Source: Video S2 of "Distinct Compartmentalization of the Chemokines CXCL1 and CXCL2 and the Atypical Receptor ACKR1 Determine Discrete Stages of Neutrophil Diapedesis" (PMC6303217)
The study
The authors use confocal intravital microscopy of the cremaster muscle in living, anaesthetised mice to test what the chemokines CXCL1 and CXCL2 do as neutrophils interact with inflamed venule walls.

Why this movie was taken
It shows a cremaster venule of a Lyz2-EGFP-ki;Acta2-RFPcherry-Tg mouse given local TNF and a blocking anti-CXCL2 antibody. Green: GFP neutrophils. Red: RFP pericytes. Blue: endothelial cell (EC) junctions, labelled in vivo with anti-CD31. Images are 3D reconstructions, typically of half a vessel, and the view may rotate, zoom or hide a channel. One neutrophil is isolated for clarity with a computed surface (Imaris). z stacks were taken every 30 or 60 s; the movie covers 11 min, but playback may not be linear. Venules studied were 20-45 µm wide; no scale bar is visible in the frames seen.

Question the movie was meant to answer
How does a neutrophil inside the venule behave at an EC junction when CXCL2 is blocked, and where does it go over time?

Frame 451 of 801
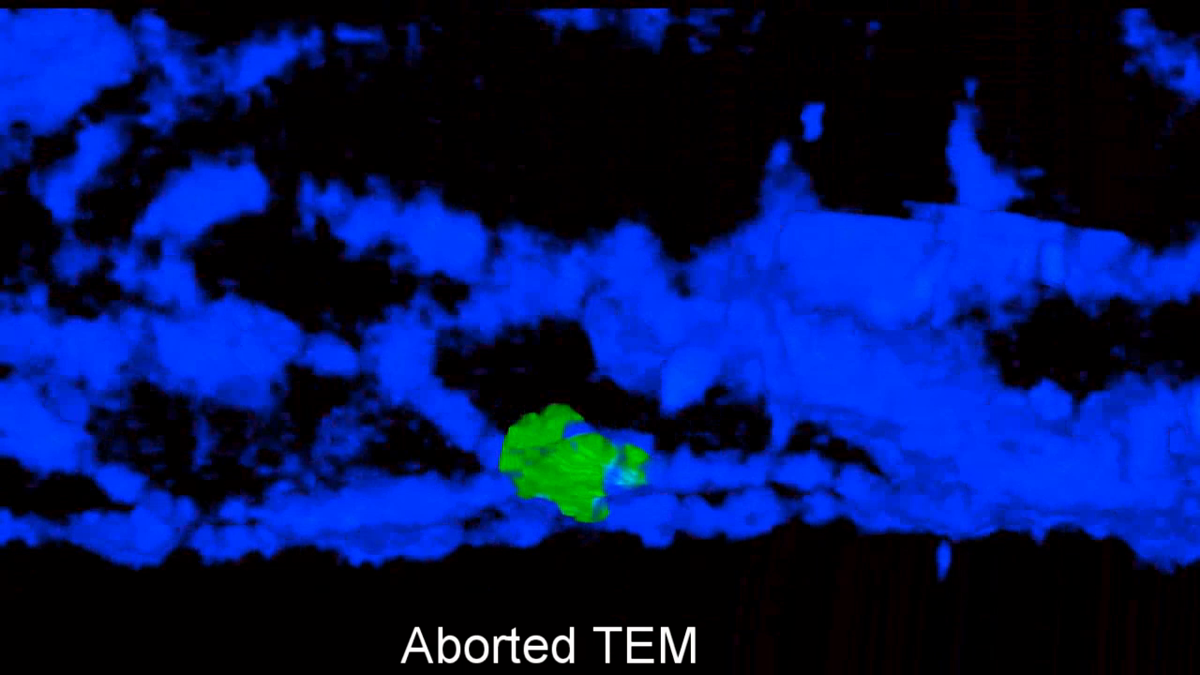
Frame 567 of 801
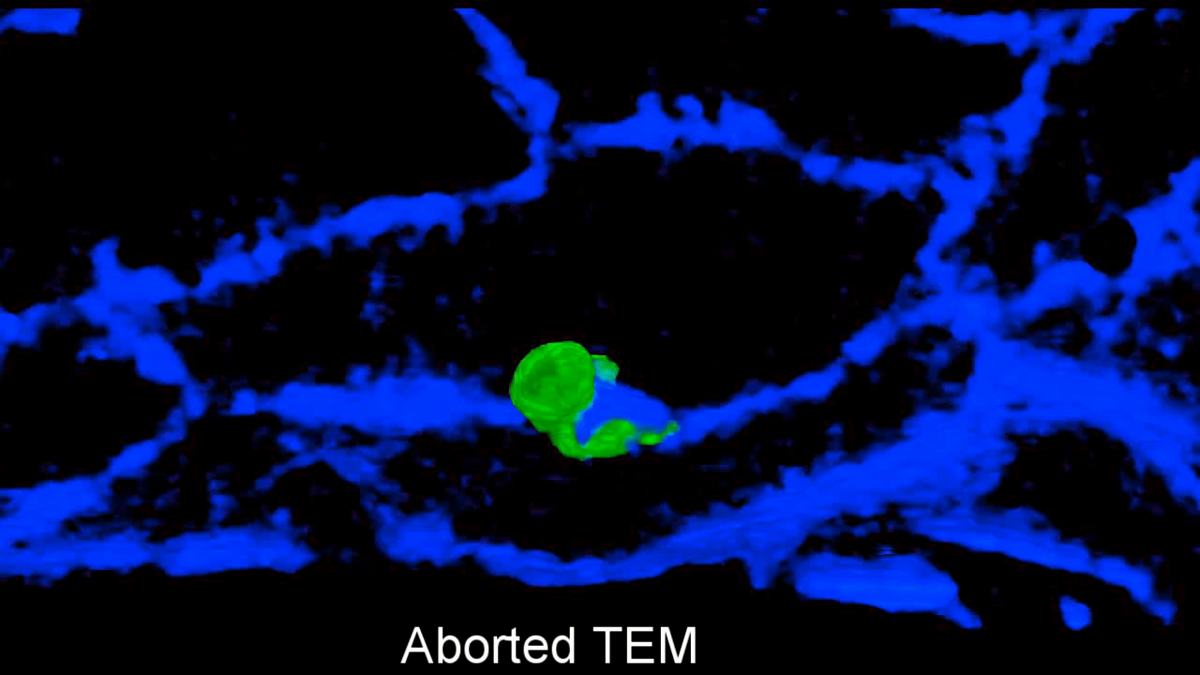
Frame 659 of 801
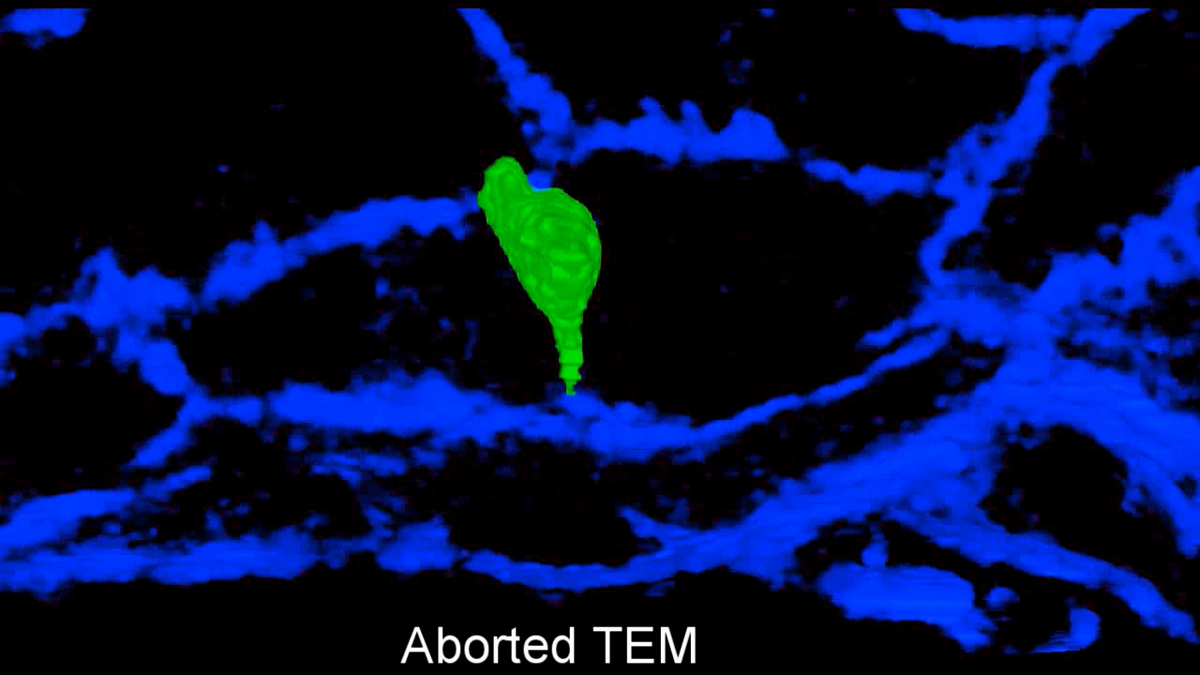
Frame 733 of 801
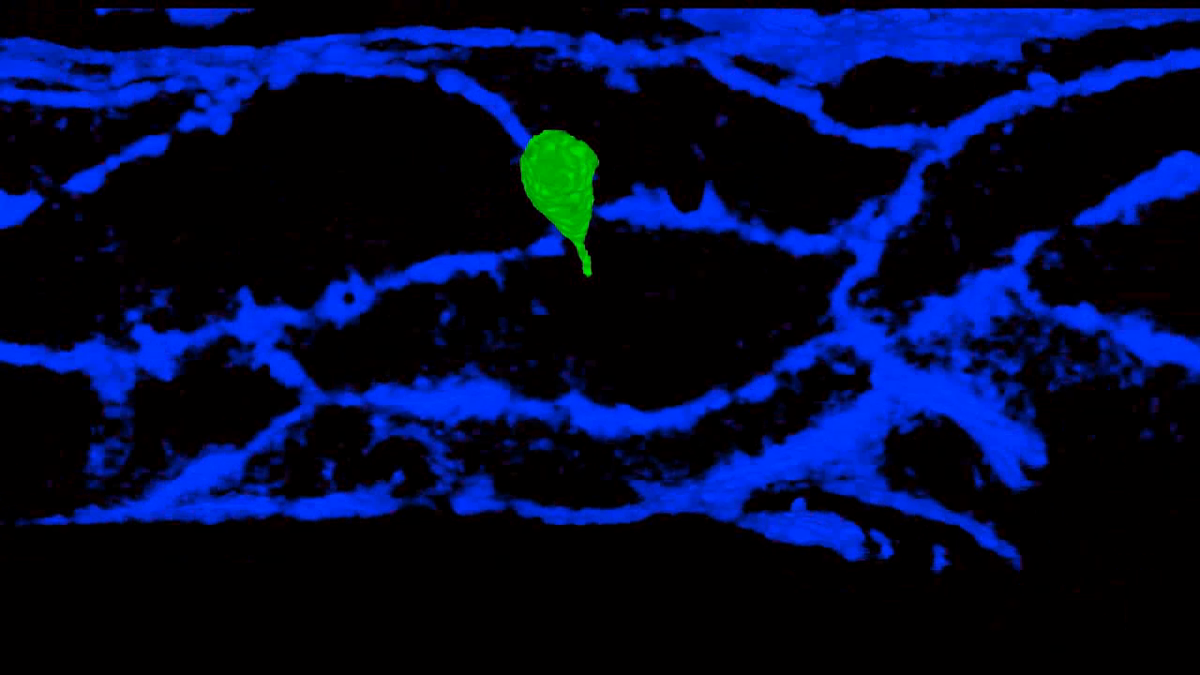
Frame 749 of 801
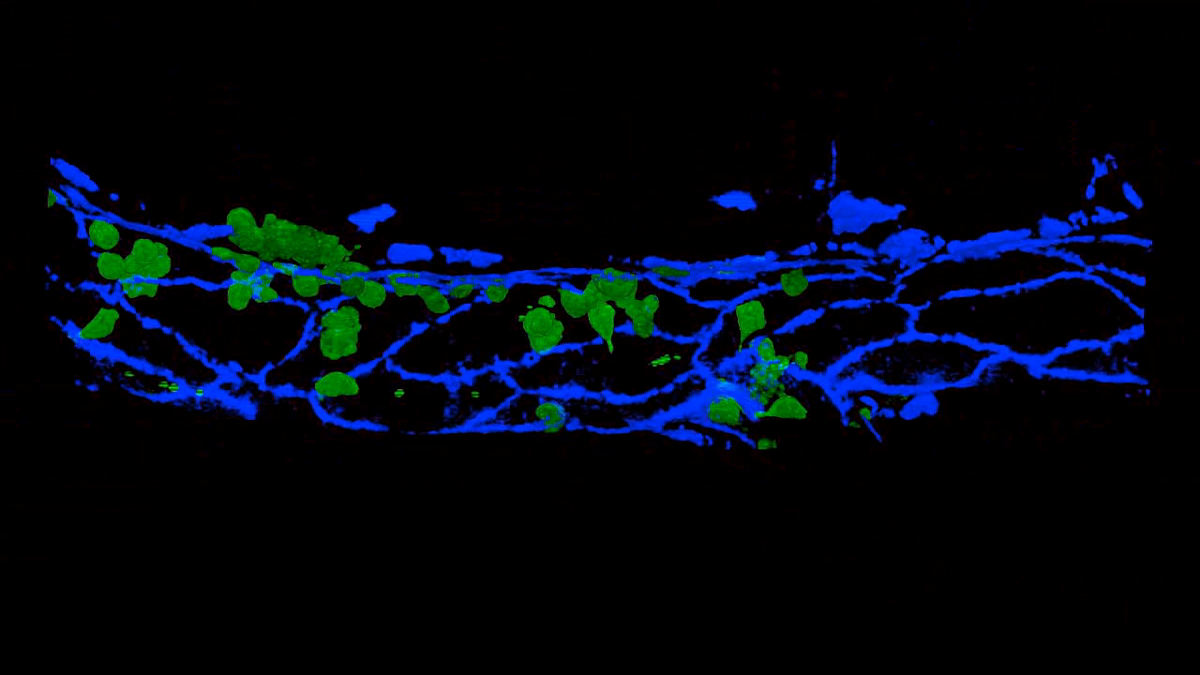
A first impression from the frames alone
The front enlarges one stack before it collapses, and the body then recoils into the lumen. Seen: the lobe along one side of the junction is larger at 592 than at 572, shrinks to a thin strip by 611 and is gone by 631, while the body rounds and enlarges. Known: a cell that merely stalls would be expected to stop protruding before detaching. Inference: the front stays protrusive without CXCL2 but loses the signal or adhesion that makes entry irreversible, so the abort looks like an active switch from protrusion to contraction. This is one cell and one stack of spreading.

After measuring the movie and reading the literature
White cell pushes through, then pulls back
With one guidance chemical blocked, one white blood cell spread a foot under the vessel lining over four images, withdrew most of it over the next two and crawled away; the authors already reported this retreat, and the last extra growth is seen once and is partly the covering flap shifting.

A neutrophil leaving the blood first pushes a front between two endothelial cells, then pours its body after it. Here CXCL2 is blocked and the cell fails. The first reader saw the front swell once more before collapsing and read this as an active switch from pushing to contracting. That mechanism cannot be tested here: there is one aborted cell, no raw volume, and no actin, myosin or adhesion signal.

The timing is sound. The film has 12 stacks, consistent with one a minute, and the stretch before frame 587 is a camera tour of a single stack. At the next stack the visible lobe is 41% larger, against 7% from the camera alone, and 32-47% larger over eight display thresholds. But two thirds of the new green area was covered by CD31 before. Lobe and flap together grow only 10%; the outer edge advances 6.4 px and the flap border recedes 4.8 px, while CD31 elsewhere is steady. Some spreading is real and some is uncovering.

It is not a single burst. The part outside the body rises through four stacks, falls by two thirds in one interval, and is not visible below the flap in the next. Any front that grows and is lost has a largest stack, so finding it just before the decline says little about mechanism.

The cell then rounds (solidity 0.98) and most displacement follows; I cannot confirm a recoil. Against a clean collapse, a thread and a spot of cell remain at the junction at stack 7, and the paper's 5 min panel shows a tail there. So withdrawal by contraction, by lost adhesion, or partly by being drawn out as a tail all remain open.

One of one control crossing shows no front collapse and includes a phase with level body and growing lobe, so that phase is not peculiar to aborts. Its section-view measure fluctuated and cannot prove steady growth. None of the three other movies holds another abort.

The paper reports protrusion, retraction and return to the lumen for this very cell, counts such events, and attributes them to a missing directional cue. Figures S2 and S6 add crawling data and abort counts, not front size. Reversals in aged mice are linked to CXCR2 desensitisation, and myosin-deficient T cells protrude without completing entry. What is left is the front-size curve of one cell: measurable in raw stacks across many events, but ordinary as it stands.

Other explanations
1. Flap uncovering or view effect explains most of the 572-592 step. For: 997 of 1526 new pixels were CD31-blue; footprint only +10%; body radius level. Against: outer edge moves out 6.4 px, 529 pixels on black, static CD31 unchanged. Probability 0.45 for that step; it does not explain the collapse.
2. Active switch from protrusion to contraction through loss of CXCL2 (first reader). For: cell is round (solidity 0.98) before most displacement. Against: passive adhesion loss with cortical tension also rounds a cell; no reporter; no untreated abort filmed. Untested; probability 0.25.
3. Cell repolarises and draws its former front out as a tail. For: thread and junctional spot at stack 7; Figure 2G at 5 min shows an elongated cell with a tail at the junction. Against: the lobe is withdrawn and the cell round in the luminal view at stack 5; but a tail hidden behind the body cannot be excluded there. Probability 0.25.
4. Isosurface threshold or focus artefact. Against: body surface does not dilate as the lobe grows; ratio holds for green cut-offs 40-120. These test the render, not the Imaris threshold. Probability 0.1.
Rivals are not exclusive.

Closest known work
Nearest: PMC6303217 (opened; source): same cell, same retraction. Left over: only the stack-by-stack front size of this cell.
PMC8284598 (opened, passages): in aged mice neutrophils retract after partial or full TEM and re-enter the lumen; CXCR2 desensitisation, abolished or reduced by neutrophil GRK2 deletion. Same kind of event and receptor; differs in cause (excess CXCL1); no front-size dynamics in passages read.
PMC3777879 (opened, passages): myosin-IIA-deficient T cells push protrusions through endothelium but do not complete crossing. Same split between protrusion and completion; different cell, in vitro, stuck rather than withdrawn.
PMC8437435 (opened, passages): neutrophils cross beneath asymmetric endothelial junctional protrusions; bears on the CD31 flap, not on aborts.
PMC6456621 (opened, passages): integrin roles and uropod elongation; no aborted entry in passages read.
PMC4504024 (opened, search words not found): reverse TEM via LTB4, elastase and JAM-C, from its abstract.
PMC10724141 (not opened, abstract): Rac-then-Rho protrusion-retraction cycles in general.

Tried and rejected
Body radius as volume: rejected, the cell is not a sphere (projected area 8358 px at stack 0, 12971 at stack 6), and the two radius methods disagree on the fall from stack 0 to 2 (48.5 to 39.0 px; 51.7 to 45.8). 
Affine-aligned lobe counts: contaminated by caption pixels; only radii kept. 
Green within the lobe box at stack 5 (2314 px) is mostly the overlapping body, so not used as lobe area. 
Depth at the peak: the rotation shows only stack 2. 
Control section view (frames 673-821): mixed-colour mask 40296, 30102, 47963 px is not monotonic; the mask mixes colours and view, so strict monotonic growth in the control is not claimed and small fluctuations are not excluded. 
Eight literature searches gave no stack-resolved front before an abort; open papers and abstracts only.

